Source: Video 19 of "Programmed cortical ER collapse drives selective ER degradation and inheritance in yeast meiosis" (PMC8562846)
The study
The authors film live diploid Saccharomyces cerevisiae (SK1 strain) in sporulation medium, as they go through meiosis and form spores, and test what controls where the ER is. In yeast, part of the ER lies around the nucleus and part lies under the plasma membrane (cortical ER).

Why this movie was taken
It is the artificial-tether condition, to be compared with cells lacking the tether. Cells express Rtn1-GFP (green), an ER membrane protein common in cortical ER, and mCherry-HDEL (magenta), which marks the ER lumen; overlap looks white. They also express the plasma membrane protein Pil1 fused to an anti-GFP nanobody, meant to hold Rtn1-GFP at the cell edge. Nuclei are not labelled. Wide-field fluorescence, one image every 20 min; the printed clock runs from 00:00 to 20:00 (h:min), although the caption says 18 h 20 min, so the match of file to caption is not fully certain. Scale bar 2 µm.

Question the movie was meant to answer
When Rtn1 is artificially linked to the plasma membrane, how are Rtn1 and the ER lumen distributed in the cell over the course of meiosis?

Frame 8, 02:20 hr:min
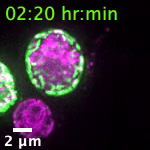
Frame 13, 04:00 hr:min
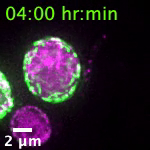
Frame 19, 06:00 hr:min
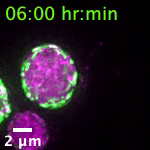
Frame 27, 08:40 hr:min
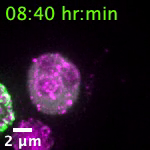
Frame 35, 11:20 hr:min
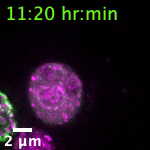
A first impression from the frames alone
Round HDEL beads appear and the Rtn1 rim thins before GFP is released. Frames: by 06:40 round HDEL-bright, Rtn1-poor beads sit between the thinning Rtn1 segments and inside the cell, while GFP is still cortical and the probable vacuole still excludes it. GFP becomes diffuse only by 07:20. Inference: ER left outside the spores may break into vesicles as an early step, before vacuole contents visibly mix with cytoplasm. A slow protease or ion leak from the vacuole could also cause it. If ER fragmentation comes first, it may be a regulated part of clearing the mother cell and not a result of lysis.

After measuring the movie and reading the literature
ER beads appear before GFP release in sporulation
In one filmed sporulating yeast cell, 11 of 14 bright beads of ER lumen marker at the cell edge were already in place 40 to 60 minutes before the GFP on ER membranes was suddenly set free, and they sat on patches rich in the membrane protein, not in gaps between them.

When yeast make spores, some ER stays in the mother cell and is destroyed around the time its vacuole bursts. The first reader saw round, Rtn1-poor HDEL beads before GFP became diffuse and proposed that ER fragments before lysis. The tests that would prove fragmentation, regulation or vacuole integrity (vacuole markers, pH control, photobleaching, faster imaging) cannot be run on these files.

The order holds in the one cell that shows release. Of 14 rim beads at 07:20, 5 or 6 match an earlier bright spot up to 05:40, which is chance; 8 match at 06:00, 11 at 06:20 and 12 at 06:40 and 07:00, with chance near 5. Their contrast about doubles. GFP becomes diffuse between 07:00 and 07:20, excluded from three spores and filling the area that was dark. The rim dims first in one step: cell green falls about 30% at 06:40 while a neighbour loses 3%; the release itself leaves the total unchanged.

One part of the description is wrong. Before release the beads sit at the 76th to 88th percentile of rim green, with at most 1 of 14 in the lowest 30%. They look purely magenta only after GFP has gone.

Some results weaken the case. The number of rim peaks hardly changes, so patches gain contrast and settle; new objects are not shown. Red texture also rises in a neighbour, so focus may contribute. Untethered Video 18, one cell, shows red contrast rising at 06:40, one frame before cortical Rtn1 texture drops, but its peak counts fluctuate. Video 11 looks alike by eye, yet its measurement shows no step and no change in overlap with Ist2. Video 16 has rim beads without a release time, and Video 2 only late puncta.

The best account is that rim beads are the retained ER islands the paper already describes (Figs 2B-D, S2B), becoming compact before lysis. That GFP release equals lysis is inferred from the paper. A slow vacuole leak is a near rival: the one-step green loss without red loss would fit acidification, although bead positions settle slightly earlier. The dark vacuole cannot exclude a leak while GFP is membrane-bound.

Figures 4 and S4A, which show this experiment, do not reach these frames. King 2019 reports clearance of other excluded material at lysis, with no ER beading in the passages read. What is left as new is modest: lumenal compaction 40 to 60 minutes before release in one cell, with similar order in one untethered cell.

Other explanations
1. A slow vacuole leak (acid, ions, proteases) before rupture causes beads and dimming: about 40% as cause; compatible with the best explanation. For: 30% green loss in one step with no matching red loss, as acid quenching of GFP would give (established pH difference of the dyes; inference here); radius shrinks 29.75 to 29.12 px in that frame. Against: 8 and 11 of 14 beads match at 06:00 and 06:20, before that step. Not excluded: the dark vacuole cannot report a leak while GFP is membrane-bound.
2. Focus or z shift: about 20%. For: red texture rises in the cell and in the red neighbour. Against: neighbour green falls only 3%, beads persist in place after release (14 of 14 at f24), similar order in V18.
3. mCherry aggregates or another HDEL-containing body: about 20%. For: beads outlive the GFP and mCherry is stable. Against: bead sites are Rtn1-rich; a few late GFP-HDEL puncta in V2.
4. Clipping or chroma artefact: about 5%; beads remain with no bright green.
5. Needs the artificial tether: about 5%; one untethered cell (V18) also forms beads, and V16 rim beads by eye.

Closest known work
PMC8562846 (opened; source, nearest): same retained islands, tether clusters just before lysis, and clearance at lysis. Left as new: the lumen marker gathers into compact beads 40-60 min before GFP release in one cell, with similar order in one untethered cell, and the beads outlast the release. PMC6711709 (King 2019, opened by passage): excluded nuclear pores and aggregates removed coincident with vacuole lysis; cites Eastwood 2012/2015 for vacuole membrane permeabilization; no ER beading in the passages seen. PMC2668765 (not opened, abstract): reversible ER fission into vesicles in neurons after glutamate; other cell and cause. Eastwood 2012 and 2015 were not found by search and not read, so prior description there is possible.

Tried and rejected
Simple LoG counts did not mark a step in V19, V18 or V11. Masks before frame 15 in a check merged neighbours and are ignored. The 'green-poor bead' count jumps only at release (7 to 19 from f22 to f23), which follows from green becoming diffuse. V11 rim correlation gave missing values in several frames and no change at Ist2 loss. Vacuole red shows no clear leak signature. Searches for ER beading in spore mother cells found nothing beyond the source paper.

